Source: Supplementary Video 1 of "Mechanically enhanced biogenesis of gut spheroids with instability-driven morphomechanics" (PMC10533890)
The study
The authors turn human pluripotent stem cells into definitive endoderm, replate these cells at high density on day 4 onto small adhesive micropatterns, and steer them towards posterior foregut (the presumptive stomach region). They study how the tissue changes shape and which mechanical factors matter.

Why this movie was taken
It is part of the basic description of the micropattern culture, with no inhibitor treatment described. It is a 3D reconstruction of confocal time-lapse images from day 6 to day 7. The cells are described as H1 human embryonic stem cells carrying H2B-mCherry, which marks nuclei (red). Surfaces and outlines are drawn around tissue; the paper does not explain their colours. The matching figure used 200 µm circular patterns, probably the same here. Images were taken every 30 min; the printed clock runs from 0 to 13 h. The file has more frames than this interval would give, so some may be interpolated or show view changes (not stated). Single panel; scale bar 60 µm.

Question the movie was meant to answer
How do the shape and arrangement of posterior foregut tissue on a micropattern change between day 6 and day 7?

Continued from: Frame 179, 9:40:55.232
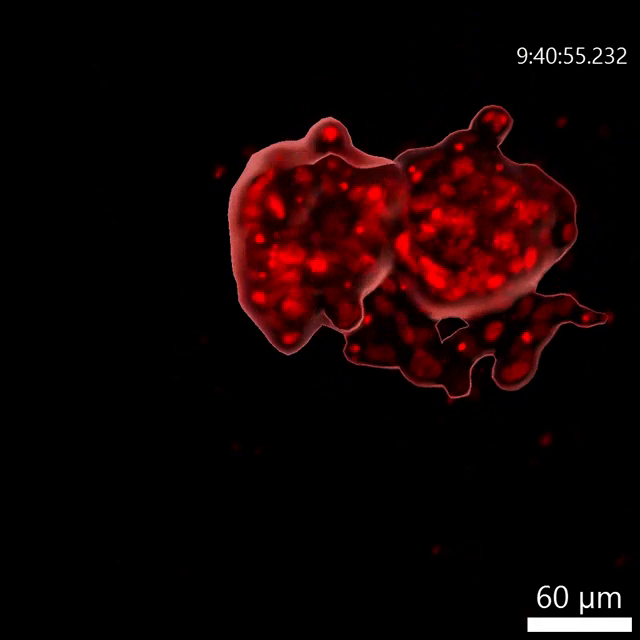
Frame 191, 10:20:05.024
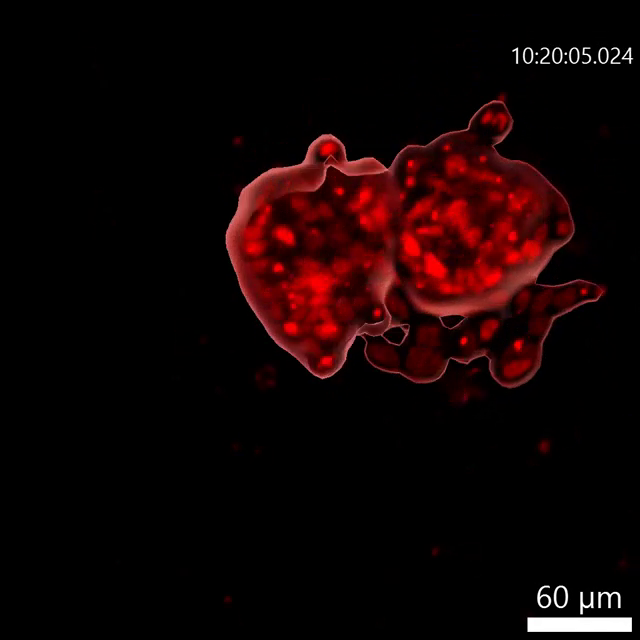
The left lobe swings around its junction with the right lobe as one connected mass, so I was too quick to say it had settled. The lobe hardly moves in the first sampled step. In the second it turns by about 15°: its lower tip travels about 27 µm down and toward the strip, its upper knob sinks about 10 µm, and the nuclei between keep their arrangement. Cell-by-cell migration would probably scatter these nuclei more. Release of a holding contact, with tension or slumping turning the lobe, fits better, while the right lobe barely moves.

That contact may lie at the strip's left end, which gives way before the lobe swings. In the first step the end retracts about 12 µm, a small hole opens in it and a nucleus is outlined apart from it. In the second, only thin bridges span a gap between this end and the lobe that has swung toward it.

The strip is also gathering toward the right lobe: its right tip lifts about 15 µm and the notch below becomes shallow as a projection disappears. Dim chromatin outside that margin may be shed, but similar calls have reversed.

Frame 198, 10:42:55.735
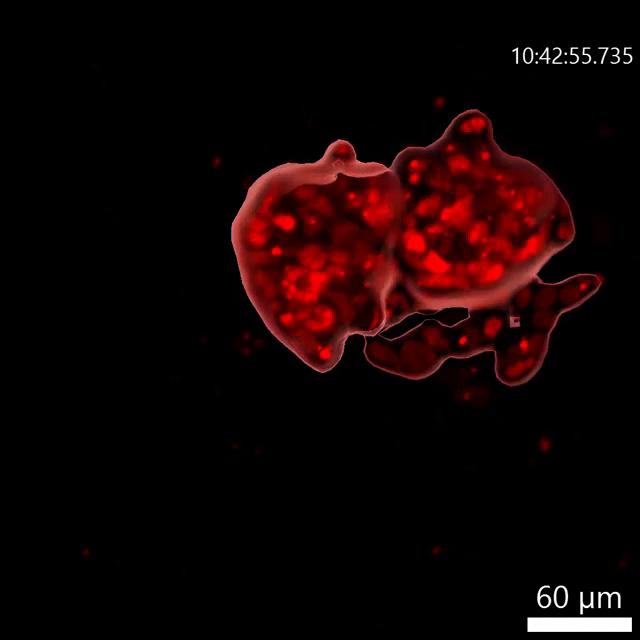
The raised tissue is pulling back from the basal strip, which still grips the substrate, so the split between them lengthens. All the change falls in one sampled step. Nuclei in the left lobe move together about 5–10 µm away from the strip, partly reversing the last swing, and right-lobe nuclei follow by only about 3 µm. Several strip nuclei hardly move. The two small holes join into an irregular slit about 50 µm long, as expected if intervening cell bridges gave way under tension, although junctions and actomyosin are unseen. The strip's left end still touches the left lobe, so separation is incomplete, and earlier gaps here resealed.

The left lobe's outer edge and lower tip also draw in about 3–4 µm, and the right lobe's stalked upper knob settles onto a broader base. This suggests mild compaction, though a loosely held mass settling could look similar. The lobes stay joined along their furrow. A tiny new hole in the strip is too small to interpret.

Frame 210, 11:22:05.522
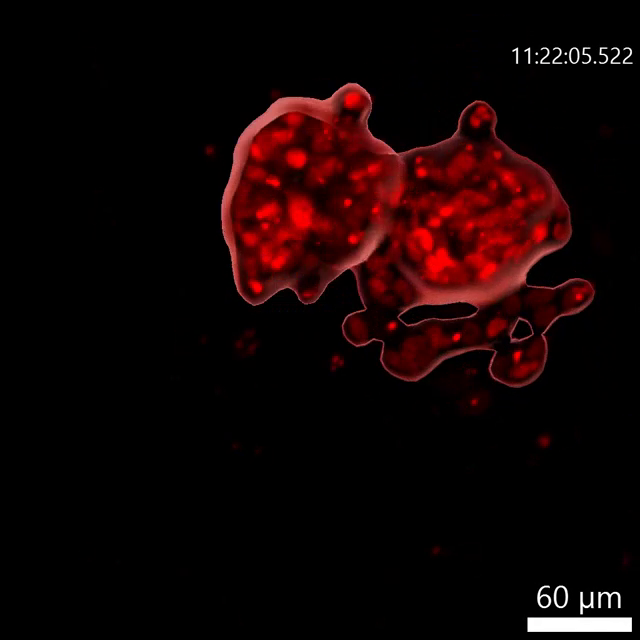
The left lobe has broken free of the basal strip and swings upward, pivoting on the right lobe, which barely moves. Its lower tip travels about 26 µm in the first sampled step and 29 µm in the second, while its upper knob rises roughly 14 then 18 µm and internal nuclei move with them, so the lobe turns as a connected mass. During the first step it still touches the strip through a nucleus-bearing point; by the second a gap of about 20 µm separates them. Releasing this contact probably let stored tension or fluid drag swing the lobe.

Its departure uncovers a nucleus-filled neck joining the strip to the right lobe. The slit shortens to about 45 µm, so the strip was not being cut off as broadly as I suggested. The small hole, however, widens to about 14 µm and the strip's right tip rounds up, consistent with local retraction. Fragmented chromatin lies where the lobe's tip had been, perhaps left behind or shed.

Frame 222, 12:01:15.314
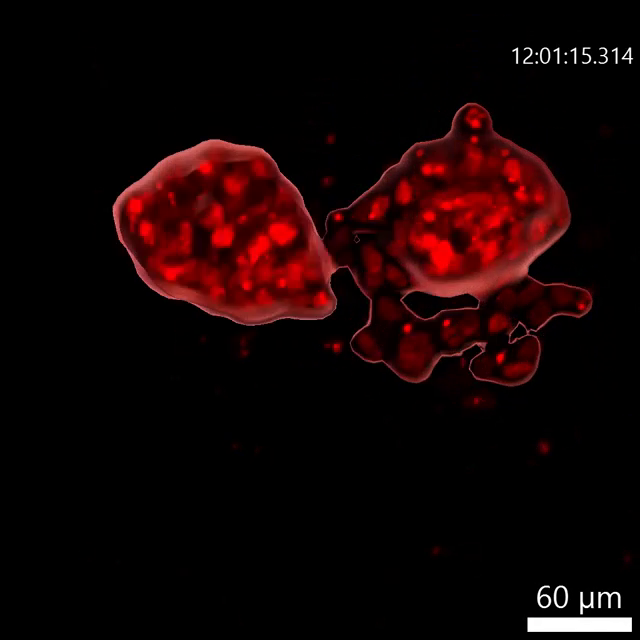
The left lobe rolls away from the right lobe and is now held mainly by a narrow neck, so the raised tissue is close to splitting into two bodies. In the first sampled step its inner edge shifts about 36 µm away as the whole lobe turns roughly 50°, reversing its last swing and carrying its nucleus-bearing knob to the far side. That exposes a thin, nucleus-bearing neck beneath it, so much of the broad junction I described along the furrow was probably overlap.

In the second step the lobe turns about 40° further the same way, while the contact narrows from roughly 28 to 18 µm. Bright nuclei that seem to match at its two ends stay about 121 µm apart through both turns, as expected if cohesive cells turn as one mass. A one-way turn of about 90° around a shrinking contact is more than the earlier rocking. Fluid drag or release of residual tension could drive it, though neither is visible here.

The right lobe barely moves, so it is still anchored. In the strip, a notch cuts inward and leaves the lower-right cells on a thin bridge, while the pinhole that opened in the neck shrinks.

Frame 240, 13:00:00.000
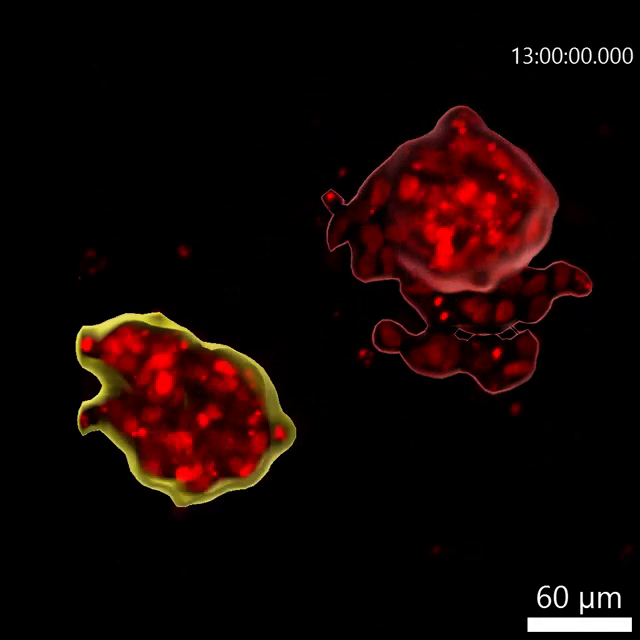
The left lobe has now detached, so one patterned colony ends as two bodies: a drifting mass of cells and a remnant still held on the disc. In the first sampled step the lobe drops about 35 µm, turns about 40° further the same way, and hangs from the neck by a single nucleus-bearing point. In the second this gives way, opening a gap of about 20 µm while the body turns another 70° or so. By 13 h the gap is about 60 µm. Turning and travelling on without visible contact favours passive drift in the medium over pulling by the remnant, but what broke the last junctions is unseen. In related stomach cultures, posterior foregut cells condense into mounds that bud off as free-floating spheroids (PMC7042400), so release may be the normal outcome here too.

The detached body stays packed with nuclei, so its cells remain cohesive. Just after release it measures about 145 by 100 µm, spheroid-like but irregular, with no demonstrated lumen. Its final notch lies at the edge of the imaged field and may only reflect incomplete imaging. Its nuclei no longer match well enough there to say where the former contact lies.

The right lobe barely moves, and its knob broadens into it. Upper strip cells shift toward it as the large slit closes, while lower cells stay behind a new partial cleft, suggesting uneven retraction and adhesion.

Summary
Posterior foregut endoderm cells form a cohesive, probably contractile sheet on an adhesive disc. Its shape probably reflects competition between cell–cell cohesion and tension on one side and grip on the substrate on the other. H2B-mCherry shows only chromatin, so these forces are inferred.

At 0 h the tissue was one lobed colony about 155 µm across. By 1:18 a nucleus-filled dome overhung the margin. It rocked and, until about 6:58, lengthened with reversals, while basal cells stayed attached and gaps among them opened and resealed. From about 7:20 the dome retreated and tipped mostly to one side, and by 9:41 the colony had two thick lobes beside a flat basal strip. One lobe broke from the strip by 11:22. It then rolled in one direction, about 90° by 12:01 and 200° by 12:40, as its neck narrowed to a point (12:20) and gave way (12:40). At 13:00 it lay about 60 µm away, still cohesive. Nuclei kept their arrangement through most of these turns, so collective displacement explains the change better than division or scattered migration.

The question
The movie answers partly. It shows clearly that a confined colony became an overhanging dome (2:59, 6:18), then two joined lobes (9:41), and finally a detached, spheroid-like body, about 145 by 100 µm when released (12:40), beside a remnant on the disc (13:00). The remnant combines a dense, thick lobe with flatter basal cells. Nuclei therefore went from one continuous colony to two packed masses plus a sparse strip. This agrees with related cultures, where posterior foregut cells condense into mounds and bud off as floating spheroids (PMC7042400).

The movie does not show what drove this. Contraction, lost adhesion and slumping or drift all remain possible. The paper's simulation movie shows a continuous band necking into separate rounded bodies, a similar sequence, but its time is dimensionless and it cannot identify the cause in these cells. Epithelial polarity and lumens cannot be judged from chromatin, and one colony cannot show how typical the outcome is.

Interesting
First, basal strip nuclei are about half as bright as those in the lobes (9:41, 13:00), and some look larger and flatter. Strip cells may be flattened and under more traction, perhaps with a different fate. I am fairly sure of the brightness difference but not its cause, since depth and thickness affect it, and unsure of size and spacing, because nuclei overlap in the lobes. Nuclear volume measurements with YAP, SOX2 and E-cadherin staining would test this.

Second, gaps along the strip repeatedly opened and resealed before the lobe left (3:39–10:43). Junctions there may rupture and re-form under tension. I am fairly sure of the larger clefts and unsure of fine outlines. An E-cadherin or membrane reporter imaged every few minutes, with laser cuts and blebbistatin, would test it.

Third, the anchored lobe stayed dense with a curved rim after the first body left (13:00). It may be a second spheroid forming, so one pattern could release tissue more than once. This is a guess. Longer imaging of many patterns, with and without gentle flow, would test it and separate active release from passive drag.

